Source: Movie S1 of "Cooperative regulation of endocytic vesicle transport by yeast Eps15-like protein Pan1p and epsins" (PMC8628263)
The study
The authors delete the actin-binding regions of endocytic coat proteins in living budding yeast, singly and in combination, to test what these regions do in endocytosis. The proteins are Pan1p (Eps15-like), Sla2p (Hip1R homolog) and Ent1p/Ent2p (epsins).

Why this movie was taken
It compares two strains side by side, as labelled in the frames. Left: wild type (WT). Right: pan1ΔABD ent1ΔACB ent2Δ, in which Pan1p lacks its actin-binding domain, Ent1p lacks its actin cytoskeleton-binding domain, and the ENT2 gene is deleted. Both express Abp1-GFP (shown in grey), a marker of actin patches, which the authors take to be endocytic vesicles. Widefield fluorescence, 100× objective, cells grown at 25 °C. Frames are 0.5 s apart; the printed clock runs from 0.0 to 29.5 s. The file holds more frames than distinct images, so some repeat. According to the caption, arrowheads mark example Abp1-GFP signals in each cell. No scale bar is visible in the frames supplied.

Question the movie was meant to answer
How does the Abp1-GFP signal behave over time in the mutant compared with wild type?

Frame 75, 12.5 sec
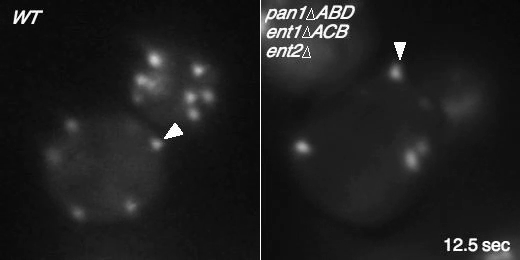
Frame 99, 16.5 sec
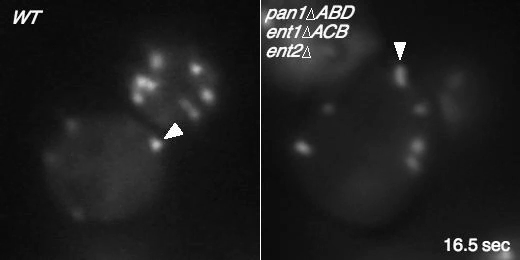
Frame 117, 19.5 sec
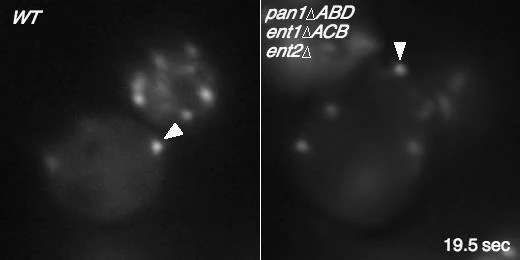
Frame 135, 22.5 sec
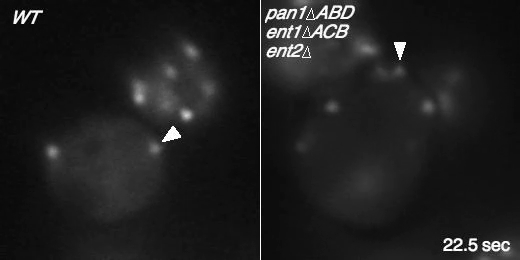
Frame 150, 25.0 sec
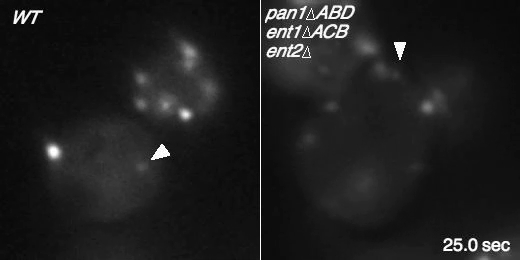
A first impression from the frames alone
The marked mutant actin patch extends inward, shortens back to the edge, and then fades there. Seen: Abp1-GFP at the marked site creeps inward, forms a streak from about 13.5 to 17 s with its outer end still at the cell edge, is compact at the edge again by about 19 s, and is nearly gone by 27 s, about 25 s after birth. The marked wild-type patch stays round, leaves the edge once, and is gone about 16 s after birth. Known: Pan1 and the epsins help connect coat to actin. Inference: with these links weakened, actin may grow inward as a short tail that slips from the coat, or a real invagination may form and retract. Abp1 alone cannot tell these apart. The cycle of extension, return and late fading is more informative than lifetime alone, because it suggests force is made but not held. An overlapping patch or a focus change remains possible.

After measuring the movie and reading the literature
Mutant actin patch stretches inward, then inner part vanishes
In a yeast mutant with weakened links between the endocytic coat and actin, one marked actin spot stretches into the cell and looks compact at the edge again seconds later, as the authors themselves plot and describe, but in this one case the inner half swings sideways and fades rather than shortening straight back.

Normal yeast endocytic patches build actin, move inward once and disappear. In the triple mutant, Pan1 and the epsins cannot bind actin properly. The first reader saw the marked mutant patch reach inward, shorten back to the edge and fade.

What this movie cannot test comes first: with one colour and one plane, coat, membrane and actin cannot be told apart, and the full cycle was established in only one patch of one cell.

The extension is real. The spot creeps inward until 13 s, then is rod-like until 17 s, twice as long as wide, with its outer end at the edge. The marked wild-type patch stays round and then leaves. Elongation alone is not peculiar to the mutant, however: sustained elongation occurs in 5 of 17 mutant tracks and 1 of 6 wild-type tracks.

The return is not a straight shortening. The inner and outer parts stay near 9 pixels apart from 14.5 to 18.5 s, while the inner part swings about 60 degrees sideways and loses most of its brightness. A simulated rod shortening along its axis would shrink the separation. Meanwhile the outer part brightens to a peak at 19 s and decays. Drift is too small to explain this.

Two explanations are nearly level. Two overlapping assemblies fit the two-lobed shape, beating a tapered line at 4 of 5 times tested, and other patches appear close by. But a single tail that pivots and fades reproduces the constant separation too, and a tail with a bright tip would look two-lobed. In Movie S3 one mutant Pan1 spot stays put while actin shifts slightly off it and outlives it, though not clearly inward and in a crowded area. Membrane retraction is less likely but was not imaged. The reader's cautious choice stays open; 'force made but not held' does not follow.

The event is already in the paper. The text describes transient tail-like structures that gradually shorten, citing this movie, and Figure 3A boxes this patch with a kymograph showing bulge and return. Actin tails in sla2 mutants and in-and-back patches in scission mutants are also known.

What is left is small: in this one example the inner actin moves aside and fades. No clean repeat was found in 2 of 2 other movies, and a second mutant site elongates without clearly returning. It is a caution about one illustration, not a finding.

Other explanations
1) One actin tail from a stationary coat that swings and disassembles; close to the authors' reading, about 43%. For: the paper reports tails from Pan1 patches; the pivot simulation fits the geometry; in S3, 1 mutant Pan1 spot stays within about 1.5 px for 45 s while Abp140 coincides, then sits 2-4 px off and outlives it. Against: that offset is not clearly inward and is crowded; a plain tapered line fits worse at 4 of 5 times. Simple axial shortening is not supported. 2) Invagination that retracts, about 7%. For: retraction is known in scission mutants. Against: the inner part does not retrace its path; membrane was not imaged. 3) Focus change or cell movement, about 5%. Against: a neighbouring patch stays sharp and moves only about 1.5-3 px. A local move out of plane remains possible. 4) Compression or repeated frames: unlikely to be the cause, since the shape changes over about ten distinct frames.

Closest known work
Nearest: PMC8628263 (source, opened): same strain, same patch, same event; it calls it gradual shortening of a tail. Left as new: only that the inner part of this one patch swings aside and fades. PMC4775215 (opened, passages): elongated actin tails from non-motile sites in sla2 deletion and pan1-18TA sla2 deletion; different mutant. PMC4386032 (opened, passages): Abp1 and Sla2 patches that invaginate then retract in vps1 mutants, over 65% retraction without amphiphysin and Vps1; same in-and-back pattern, but a scission defect. PMC8129110 (opened, no matching passage; abstract only): Sla2/Ent1 anchor for actin force.

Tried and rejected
Straight axial shortening. Constant separation as proof of two patches: rejected, a pivoting tail gives it too. Panel drift as cause; the WT drift estimate jumps after about 22 s because the arrowhead moves, so it was not used. The spot census and tracks are affected by arrowheads and crowding, and show elongated tracks in WT too (1 of 6), so no mutant-versus-WT frequency is claimed.

